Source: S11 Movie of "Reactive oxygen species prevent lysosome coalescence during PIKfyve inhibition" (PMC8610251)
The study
The authors treat cultured mouse macrophages (RAW) and human RPE cells with different agents used to raise ROS, and ask how each affects lysosome size, number and movement, with and without inhibition of the lipid kinase PIKfyve.

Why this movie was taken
It belongs to a set of live recordings comparing lysosome motility in RPE cells given vehicle, a ROS agent or the microtubule-depolymerizing drug nocodazole. Here the cells received 5 µM monochlorobimane (MCB), which targets glutathione, for 30 min; no PIKfyve inhibitor is listed. Lysosomes (here including late endosomes and endolysosomes) were pre-loaded with Lucifer yellow, a fluid-phase dye, shown as white/grey spots. The thin lines are not explained in the caption; they are probably whole-movie tracks from the Imaris tracking software used in the paper. Single panel, one confocal plane at mid-cell, one frame about every 8 s for about 6 min (printed clock 0:00 to 6:03). Scale bar 10 µm.

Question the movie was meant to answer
How do lysosomes move in an RPE cell treated with MCB, in speed, path length and net displacement?

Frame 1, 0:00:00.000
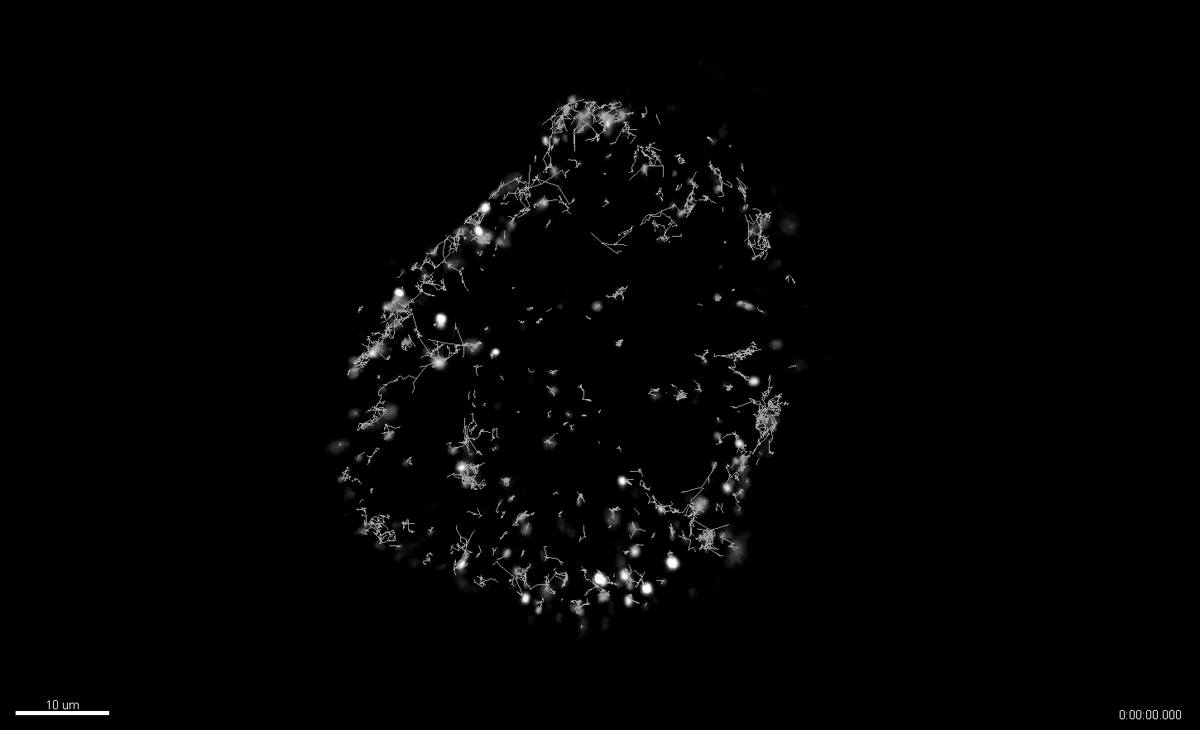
Lysosomes in this RPE cell are the endpoints of endocytosis: they received Lucifer yellow as swallowed fluid, so each spot marks a dye-filled endosome, endolysosome or lysosome. In mammalian cells generally, kinesins carry these organelles outward along microtubules and dynein carries them inward, with frequent pauses and reversals, and this traffic brings lysosomes together to fuse, split and exchange cargo. PIKfyve, which supports lysosome fission, is not listed as inhibited here. Monochlorobimane (MCB) is conjugated to glutathione, so it uses up some of the main thiol antioxidant and may let ROS rise. How far it does so here is uncertain: in fibroblasts, 5 µM MCB serves as a glutathione probe for up to 60 min without loss of viability [PMC8869332]. The movie asks whether transport survives the treatment, but does not measure glutathione or ROS.

At the start, the lysosomes are separate spots, the brighter ones around 1 µm across, with no large swollen vacuoles. They crowd the cell margins and are sparse and dim in the middle, where the nucleus probably excludes many of them from this plane. The lines, if they are whole-movie tracks, preview what is coming: most are short, tangled paths, suggesting tethered or back-and-forth movement, while a few run several micrometres near the margins, as expected of motor-driven runs. One still frame cannot give speed, and without the vehicle cell nothing here can yet be credited to the drug.

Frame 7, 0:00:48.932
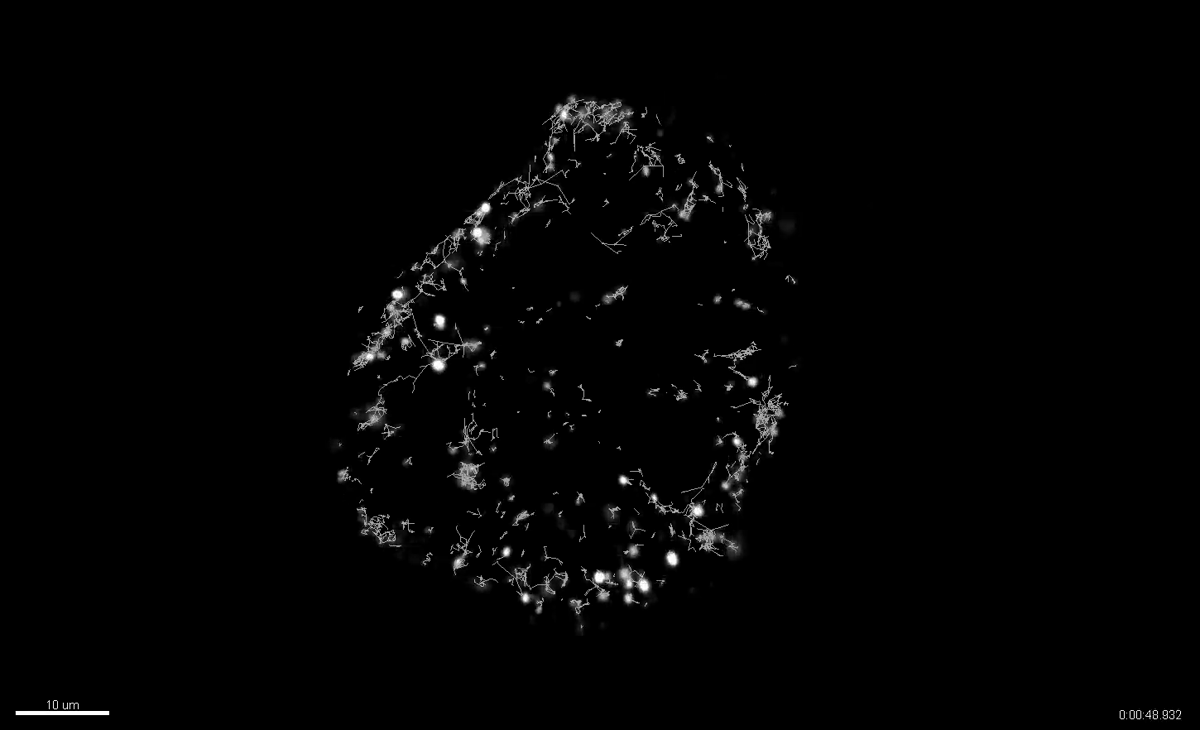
Most of the bright lysosomes are held locally over these 49 s: those along the lower margin and left flank end within about half a micrometre of where they began, and mostly jiggle between frames. This fits lysosomes that are tethered, paused, or pulled by opposing motors, but similar confinement is common in untreated cells, so it is not evidence of an MCB effect.

A minority are less settled. On the upper left margin, one of two bright lysosomes hops over 1 µm toward its neighbour, stays there for about 16 s, then returns almost to its starting place, so a real excursion leaves almost no net displacement. A dim lysosome near the cell centre stays put for most of the interval, then shifts about 1.2 µm in the last step, a stop-and-go pattern that is probably the start of a motor-driven run. With 8 s between frames, faster runs and reversals could be missed. One lysosome near the lower right margin becomes compact and bright while another near the left flank fades. Both probably moved through the focal plane; fusion or loss of contents is possible but not shown. No swelling is evident.

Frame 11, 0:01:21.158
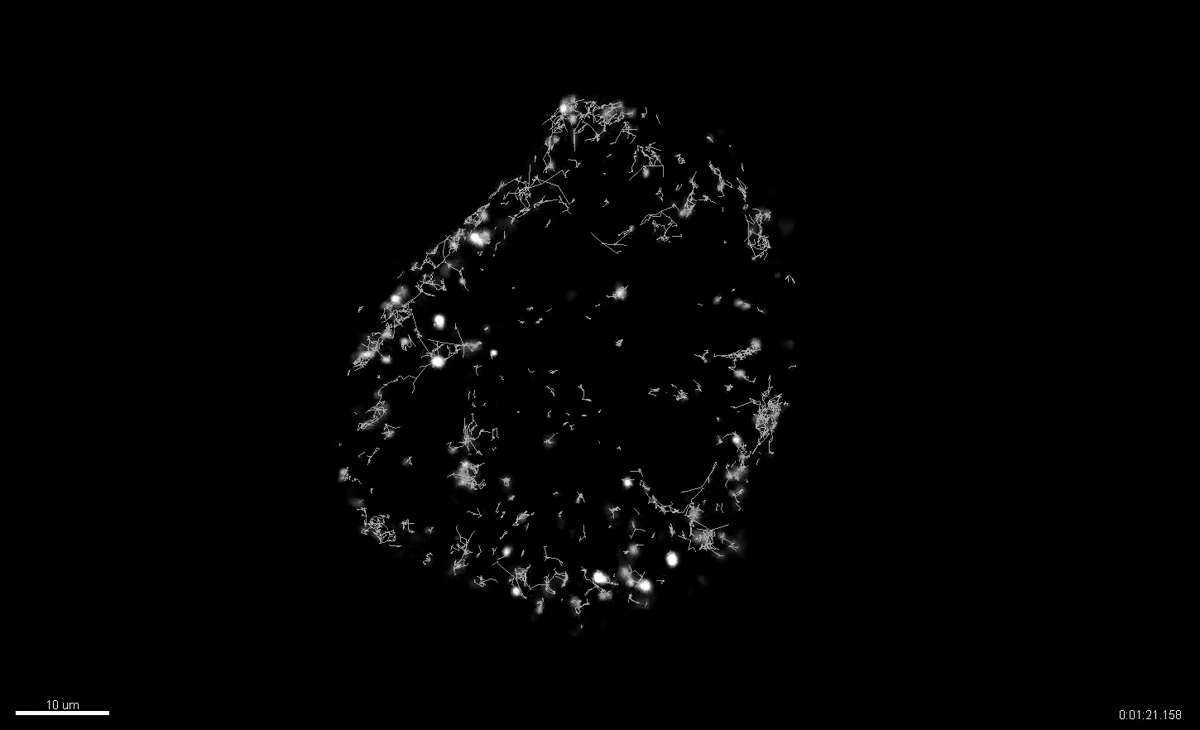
The central lysosome that had just begun to move completes its run: within the first 8 s it travels about 1.5 µm further along the same track line, roughly 0.2 µm/s, then parks and brightens for the rest of the interval. It probably rose into focus as it stopped, so transport in this MCB-treated cell includes short, fairly quick runs between long pauses. On the right flank, another lysosome holds for about 8 s, then travels roughly 1.5 µm inward over the next 24 s along its track line, dimming as it goes. Its average of about 0.06 µm/s is well below the fast runs of microtubule motors in other cells, so it is probably a motor-driven run broken by pauses. Along the lower margin, a third waits until the last 8 s and then shifts just under 1 µm. The large bright lysosomes beside it barely move.

The bright lysosome near the lower right margin fades stepwise, while a small one inside the left flank sharpens. Opposite changes like these suggest travel through the focal plane, though dye loss or fusion remains possible. No swelling appears, and without the vehicle cell the pace cannot be attributed to MCB.

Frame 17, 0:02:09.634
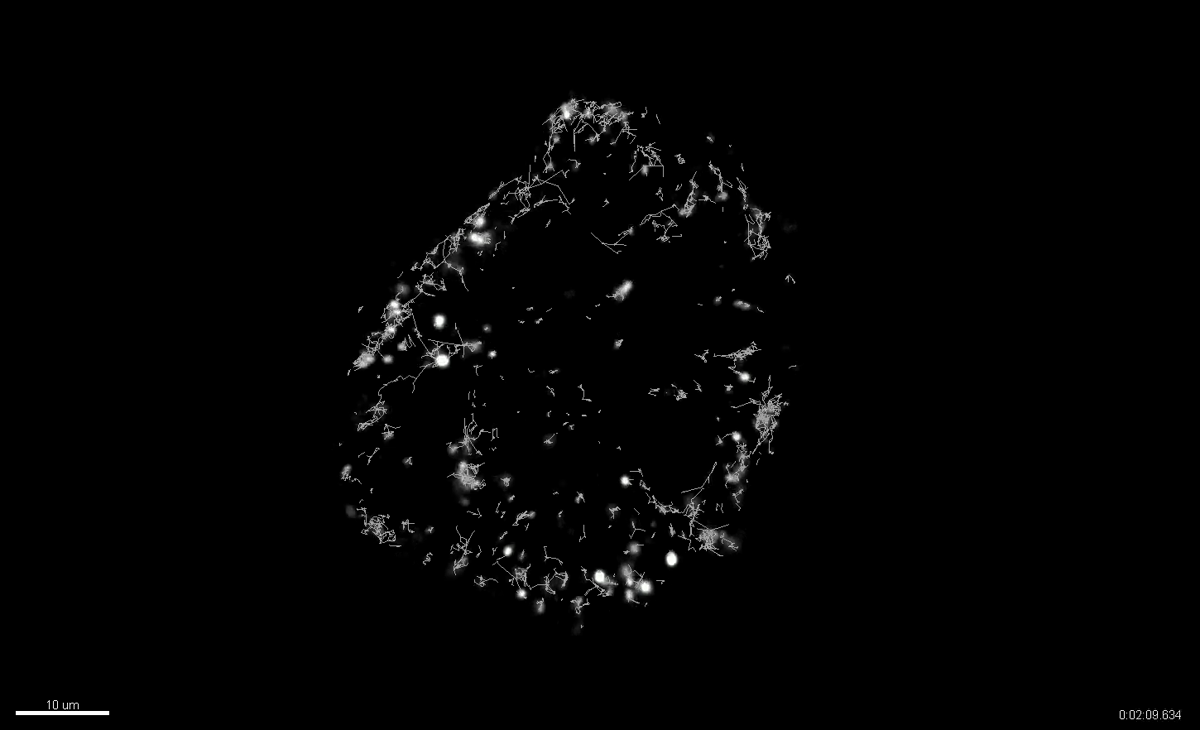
A lysosome makes a sustained inward run here while most large lysosomes hold their places. In the outer part of the left flank, a faint lysosome barely moves for the first 16 s. Over the next 32 s it travels about 6 µm along a long track line and ends against a bright, nearly stationary lysosome. Its fastest 8 s step averages about 0.26 µm/s, and its persistent path fits motor-driven transport. Inward movement would suggest dynein, as in mammalian cells generally, but neither motors nor microtubules are labelled here. Such a run brings two lysosomes into contact; whether they exchange contents cannot be seen with one dye.

The large lysosomes along the lower margin finish within a few tenths of a micrometre of where they began. The bright lysosome on the left flank shifts by about half a micrometre partway through and partly returns, as a tether or jitter would allow. At the end the lysosome in the upper centre, compact until now, stretches to roughly 2 µm. It may be extending a tubule, moving during the scan or lying beside a neighbour; one frame cannot show fission or fusion. Directed transport and strong local confinement therefore coexist, without visible swelling; neither can be credited to MCB alone.

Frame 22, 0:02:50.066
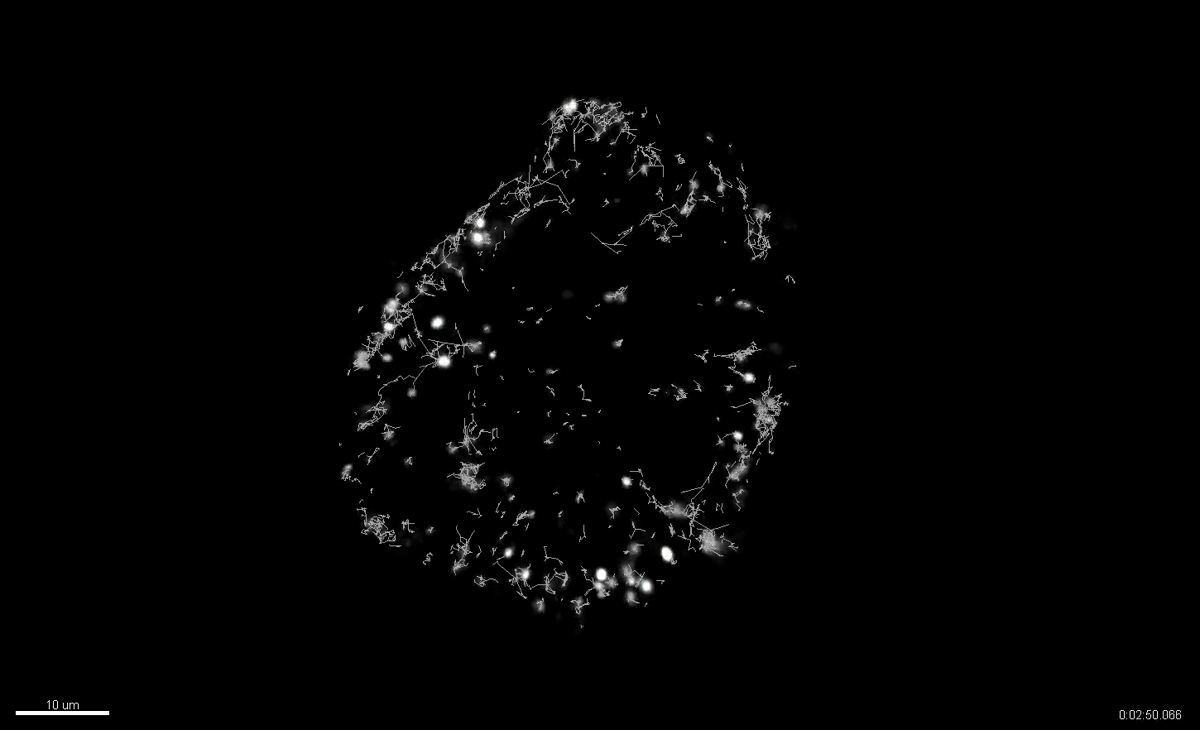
The lysosome that ran in along the left flank now turns round and leaves. It stays against the bright lysosome for the first 8 s, then separates by about 1.7 µm in one step, roughly 0.2 µm/s, and slows to under 0.1 µm/s over the next 24 s. It turns onto a side branch of the track lines and ends about 4.4 µm from the bright one. Because it had arrived from elsewhere, its departure need not be fission; a visit of about 16 s followed by a motor reversal is the simplest reading. In other cells lysosomes and late endosomes also exchange contents by transient, kissing fusions [PMC5026700], but exchange cannot be seen here. As the visitor leaves, the bright lysosome dims and shifts about 1 µm, then mostly recovers within 8 s.

At the lower margin, another lysosome moves about 2 µm inward, then parks, while its large neighbours hold. The stretched upper-centre lysosome shortens and dims within 8 s, and in the last frame it resolves into two blurred bodies just over 1 µm apart. Fission is possible, but two overlapping lysosomes sliding apart would look the same. Directed transport and its reversal thus persist under MCB, though any slowing needs the vehicle cell.

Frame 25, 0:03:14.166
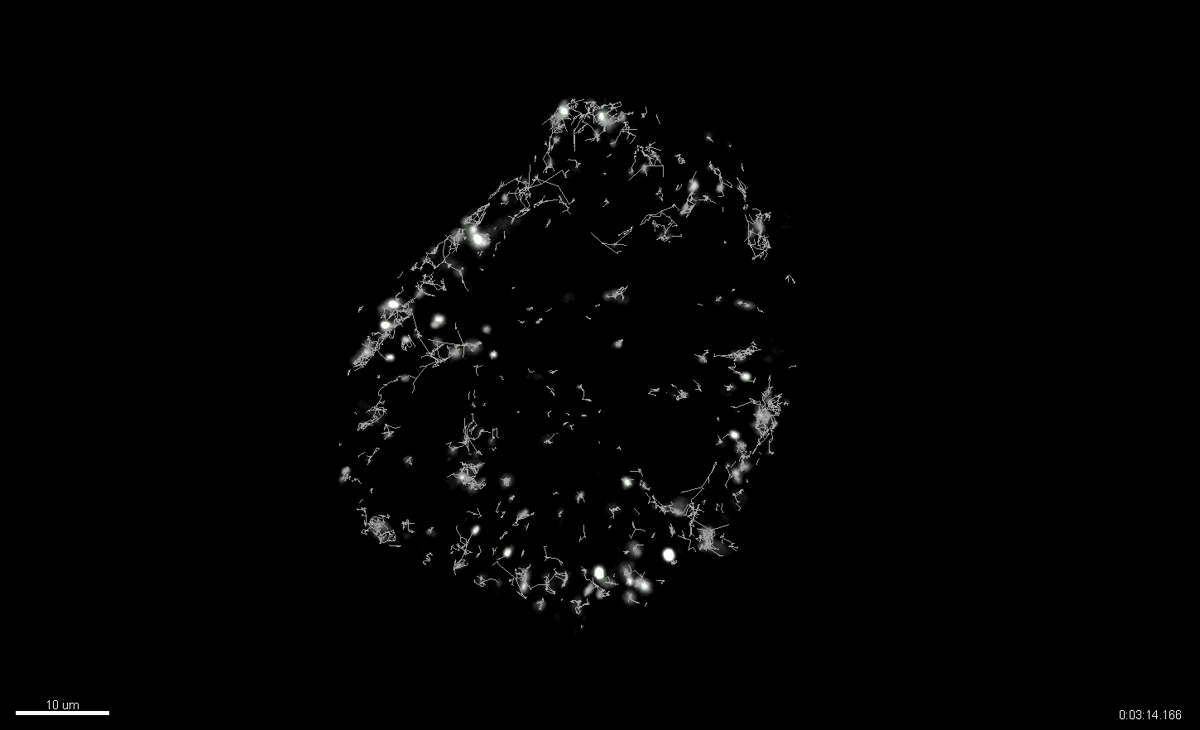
Individual lysosomes change behaviour abruptly here. The long-run lysosome on the left flank reverses, moving back about 1.4 µm in 8 s from a side branch, then creeps roughly another 1.3 µm outward along the main track line over 16 s. Such a switch probably reflects changing motor engagement or a microtubule crossing, though neither motors nor microtubules are labelled.

Its bright former neighbour, nearly stationary until now, vanishes from its place in the last 8 s, leaving only a faint blur about 1.5 µm inward. It probably moved and left focus; dye release or exocytosis is possible, but no spreading dye cloud is seen.

On the upper left margin, two lysosomes close from about 1.7 to 1.1 µm and end touching. Their contact could precede fusion or content exchange, but both remain distinguishable. The inner left-flank lysosome becomes two-lobed, either budding or overlapping a neighbour. Most large lower-margin lysosomes still hold, so stationary and mobile states coexist under MCB.

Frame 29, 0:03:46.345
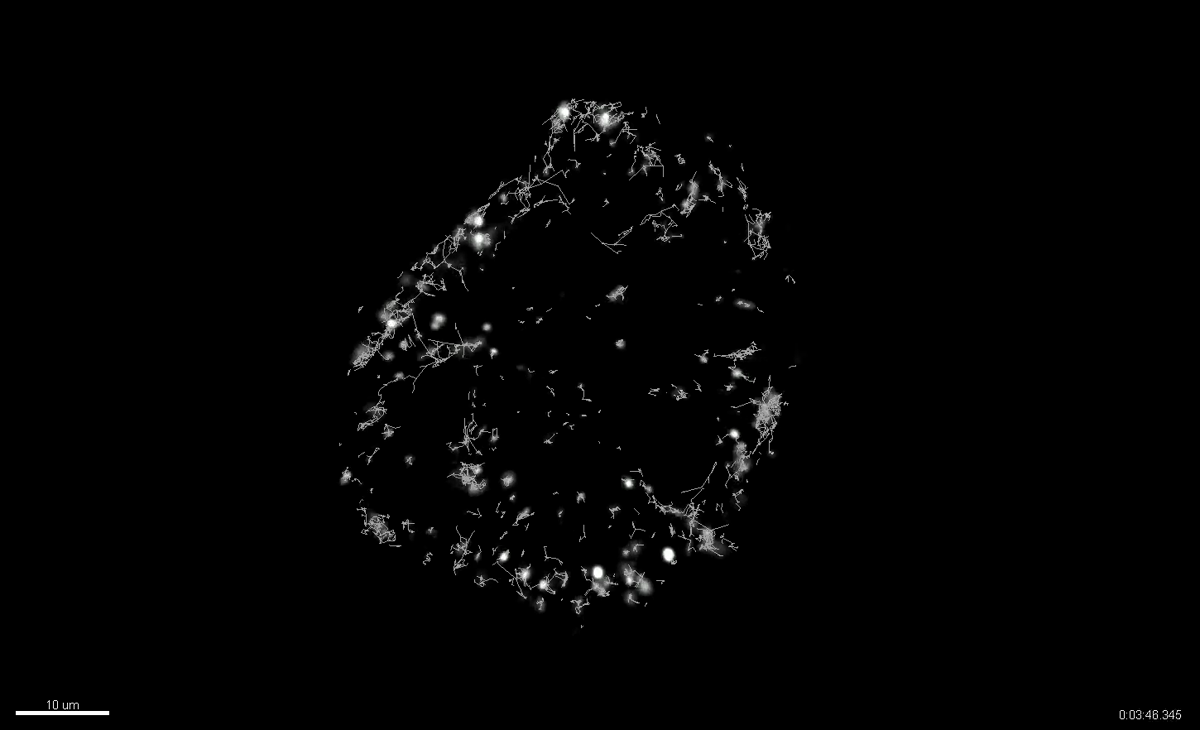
The two upper left margin lysosomes that had come into contact part again without visibly fusing: their separation grows from about 1.2 to nearly 2 µm over 32 s, mainly as the outer one shifts. Brief contact may still have allowed transfer of contents, but a single dye in both cannot reveal it. The inner left-flank lysosome keeps its two lobes throughout while dimming, so neither fission nor merging is completed; two adjacent lysosomes remain possible.

Elsewhere, small movements continue. A right-flank lysosome drifts roughly 0.9 µm inward and dims. On the left flank, one of two bright neighbours blurs abruptly after about 16 s, while the other stays sharp and shifts about half a micrometre. A small lower-margin lysosome disappears within 8 s, and another brightens there in the last frame. These separate changes best fit movement through focus rather than general dye loss. The largest lower-margin lysosomes still hold, so mobility under MCB remains mixed.

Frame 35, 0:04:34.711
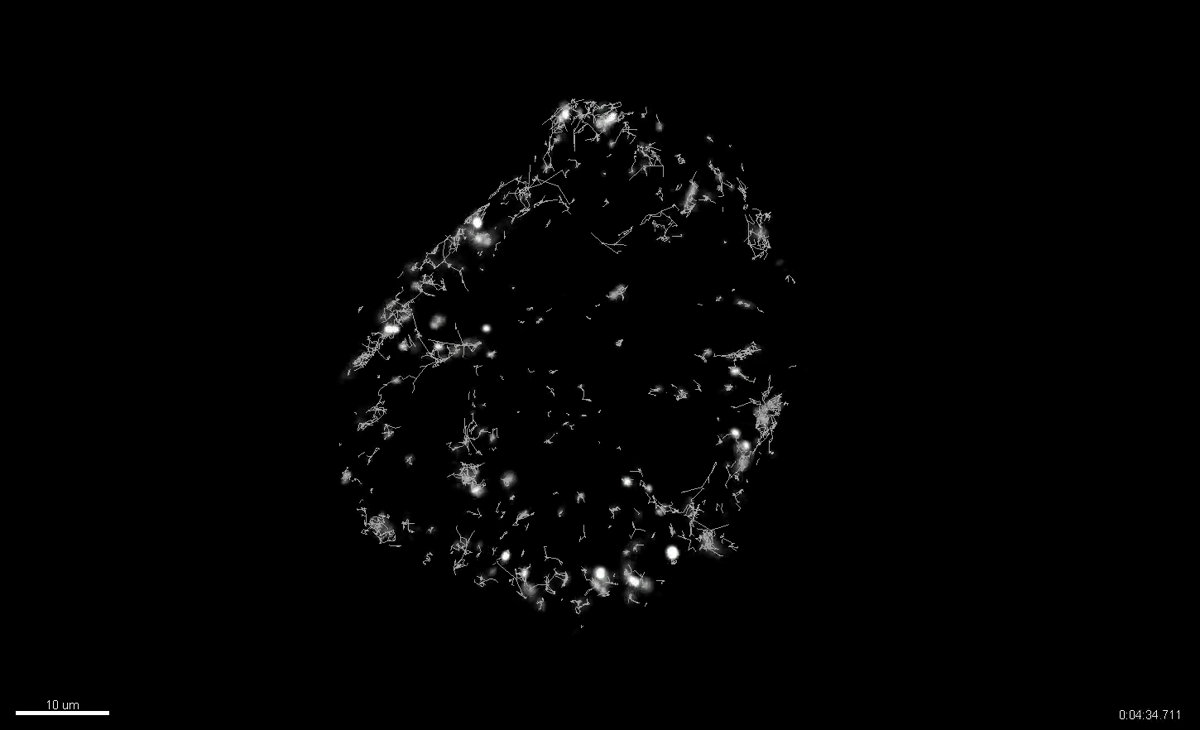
A lower-margin lysosome makes a complete out-and-back trip here: it moves about 1.5 µm outward in 16 s, at roughly 0.1 µm/s, then returns over the next 16 s and parks about where it began. Its path exceeds 3 µm, but its net displacement is near zero, so low net displacement does not mean that motors are idle. The even steps and reversal fit opposing motors or a switch between microtubules, though neither is labelled.

Most other lysosomes stay in place while neighbours drift in and out of the focal plane. The two brightest at the lower margin end within about half a micrometre of where they began and keep their size and brightness, which argues against general dye loss or swelling. Two smaller lower-margin lysosomes vanish at different times, one midway and one near the end. Another appears in the lower-left interior about 24 s in and persists. On the right flank, a blurred lysosome sharpens over the last 16 s beside a bright, stationary one. This is probably vertical movement, although a fission product or fresh arrival could look similar.

The inner left-flank lysosome still has two lobes, which makes quick fission or merging less likely and favours adjacent lysosomes or a stalled event. None of this separates an MCB effect from ordinary behaviour.

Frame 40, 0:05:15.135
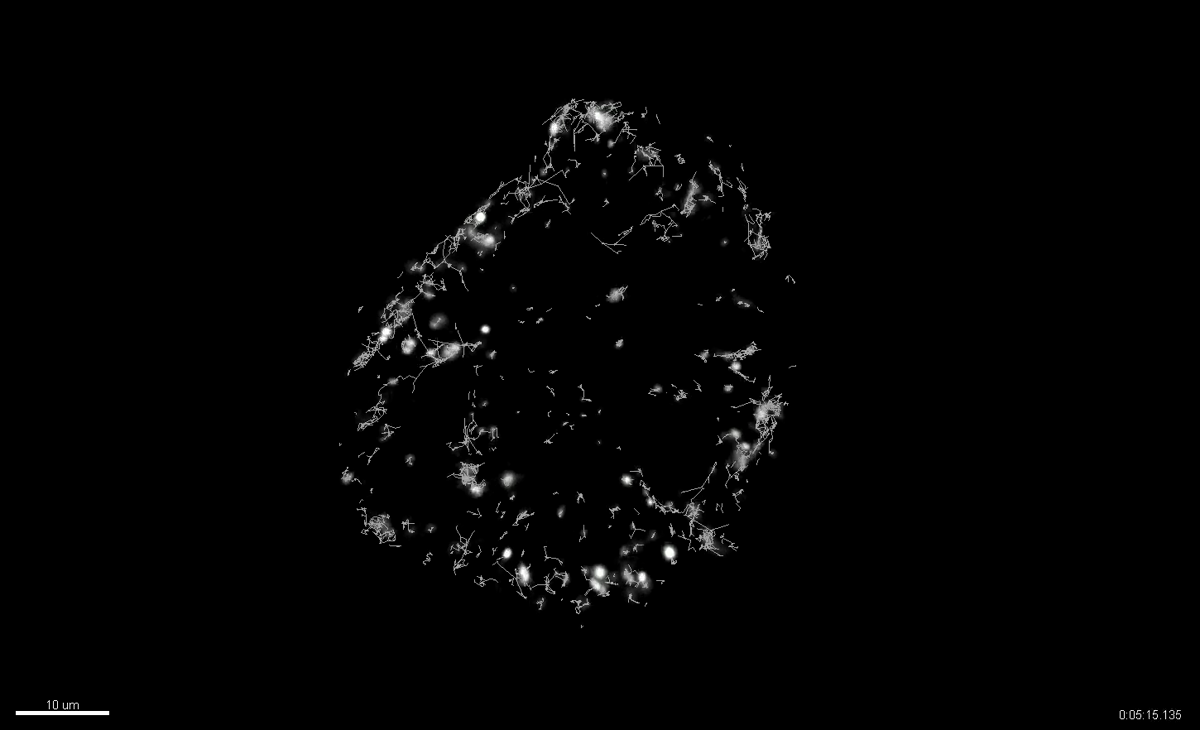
Lysosomes keep two motion states here: a back-and-forth mover at the cell apex and holding neighbours elsewhere. The apex lysosome travels about 2 µm along the margin, away from the apex, over 32 s, hesitating midway and dimming at its furthest point, then steps back about half a micrometre in the last 8 s. Its outward average near 0.07 µm/s is similar to earlier slow runs, and it is probably motor-driven transport broken by a pause and a reversal. The two brightest lower-margin lysosomes stay within about half a micrometre.

On the left flank, an elongated bright pair rounds up within 8 s, which could be fusion, but two bodies reappear later, so shifting overlap fits better. Nearby, small lysosomes gather into a brighter, still lobed cluster, so contact is clearer than merging. At the upper left margin the inner partner of the earlier pair stays dim while a lysosome about 1 µm further in brightens. The apparent gap to the outer one, now roughly 2.5 µm, may therefore be to a different neighbour rather than a true separation.

Two right-flank lysosomes blur late while a lower-margin one sharpens, so focus changes explain them better than general dye loss. No swelling appears, and without vehicle cells the speed says nothing specific about MCB.

